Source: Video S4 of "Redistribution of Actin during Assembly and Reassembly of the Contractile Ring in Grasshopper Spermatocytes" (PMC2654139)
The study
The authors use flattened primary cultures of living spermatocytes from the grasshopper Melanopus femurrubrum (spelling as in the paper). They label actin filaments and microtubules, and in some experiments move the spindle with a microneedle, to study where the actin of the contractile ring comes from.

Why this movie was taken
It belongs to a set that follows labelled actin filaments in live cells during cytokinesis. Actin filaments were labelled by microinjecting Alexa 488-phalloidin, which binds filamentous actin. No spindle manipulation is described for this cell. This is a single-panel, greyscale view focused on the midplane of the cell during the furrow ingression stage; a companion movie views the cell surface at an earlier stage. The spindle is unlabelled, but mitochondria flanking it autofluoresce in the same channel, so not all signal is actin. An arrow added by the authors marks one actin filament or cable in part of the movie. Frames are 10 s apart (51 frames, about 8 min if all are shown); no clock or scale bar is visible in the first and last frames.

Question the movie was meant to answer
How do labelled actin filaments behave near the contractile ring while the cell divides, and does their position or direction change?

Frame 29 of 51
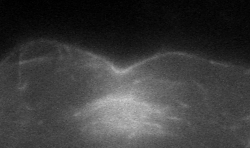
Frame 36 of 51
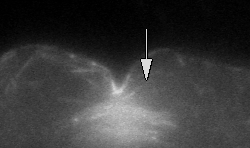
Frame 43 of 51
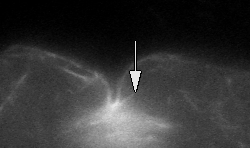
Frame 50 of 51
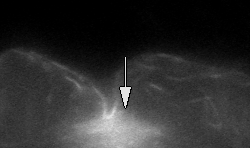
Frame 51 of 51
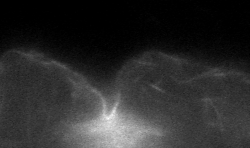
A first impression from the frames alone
A cable joined to the ring at one end swings about that junction as the ring descends. Seen: once distinct, the cable meets the actin-rich furrow base with its inner end and projects obliquely into the right half. For about 30 s or more the junction persists, then the outer end sinks faster than the base and the cable flattens toward the pole-to-pole axis before fading. Established: ring filaments are generally aligned mostly around the circumference, so a cable projecting toward a pole is not yet in the ring's main orientation. Inference: it may be captured at one end and swung by ring movement or cytoplasmic drag, with incorporation following or not. This differs from simple sideways delivery of whole filaments to the ring.

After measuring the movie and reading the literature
Actin cable meets cleavage ring, tilts only late
In one dividing grasshopper sperm-forming cell, an actin cable reaching the constricting ring held a roughly constant tilt for over a minute and then seemed to tip flatter in the last 20 to 30 seconds before it was lost, but one cable seen in one focal plane cannot show that it was hinged on the ring.

The question was whether an actin cable joined to the contractile ring at one end swings about that joint as the furrow descends. The evidence is one cable in one cell. True contact, sliding and force could not be tested: there is one focal plane and no mark on the cable.

The cable is genuine: in frames 36-47 its ridge exceeds the same search elsewhere in the half-cell, but not in frames 48-49. In filtered frames its inner end runs into the bright furrow base in frames 40-46. Contact is compatible with that, not shown: the line extrapolates 1-6 px from the base centre and contrast fades into glare.

The swing is weaker than described. From frame 39 to 46 the angle stays near 39 degrees with no trend while the base descends: the cable is carried along. Then it reads 40, 31, 24, 17 degrees in frames 46-49. With ordinary frame scatter included, that slope is negative, but dropping frame 49, after an image jump, leaves an interval that includes zero. A second object under the cable in frame 47 allows a change of focal plane. The authors' arrow shows net approach of the outer end, with a slight reversal in frames 36-41. A free cable some distance away does not rotate late on, which excludes whole-field rotation but not local shear.

Other movies: in 1 of 5, S3, the ridge at the ring stays nearly still while the outer part turns from about 30 to about 80 degrees. In S8, two dots on one filament keep their spacing while turning 0 to 26 degrees, the opposite sense to S4. S7-S10 are one cell. None of the 5 shows flattening toward the pole axis, and no hinge was readable in S7, S9 or S10.

The paper already follows this cable: Fig 3B has it steep at 120 s and nearly flat at 200 s, entering the ring. Fig 3A pictures the S3 cable turning upright with one end at the ring. The text reports an abrupt turn on entry, infers a pull, and says the turn is not visible at the midplane. Figs 5-7 add no hinge. In fission yeast, ring-attached bundles are expelled; in worms, flow aligns filaments circumferentially.

Judgement: an ordinary entry event of a kind the paper shows, with a possible brief tilt at the end. Capture followed by swinging toward the pole axis is an untested inference; I give it about 12%.

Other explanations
(1) Different cables or focal planes in frames 47-49 (about 30%). For: second object in f47, single ridge in f48, jump at 48-49, weak score. Against: smooth sequence 40, 31, 24, 17 and matching arrow positions. (2) Passive drag by furrow and cytoplasm without a joint (about 10%). For: the ring descends throughout. Against: a free cable keeps its angle in f46-49, but it is 40-50 px away and local shear is not excluded. (3) Out-of-plane turning in projection: expected by the paper, compatible with the best explanation, and not separable without z. (4) A bundle leaving the ring (about 5%), as in fission yeast; S10 shows a filament moving away in this species. Against: net approach of the outer end, though f36-41 is not an approach.

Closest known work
PMC2654139 (opened; source): nearest. Same cable, entry into the ring, and turning on entry pictured in Fig 3A. Left as new: only the measured in-plane angle of this one midplane cable and its uncertain late flattening. PMC5077295 (opened, passages; fission yeast): bundles attached to the contracting ring and projecting outward, expelled over time; similar geometry, opposite travel. PMC5117871 (opened, passages; C. elegans): flow aligns filaments circumferentially; population measure, not one cable. PMC5673306 (search abstract only; human cells): gradual myosin II-dependent reorientation. PMC5614989 (search abstract only): search-capture-pull-release.

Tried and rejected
A base-centred angular search locked on to the furrow wall (64-65 degrees) in most frames and was dropped for angles; only its arrow-tip positions are used. The automatic base finder failed in f41, so base points were set by eye. The seeded fits agree in general but differ by up to about 10 degrees in single frames (f42: 39 in a check). The S3 outer-segment fit is noisy (50-60 degrees in f35-37, 48 and lower after f43, when little free segment remains). A first S3 junction finder jumped between the ridge and the ring spot and was replaced by a windowed centroid. Cable length was not measurable under the arrow. Frame 50 gave no usable fit.

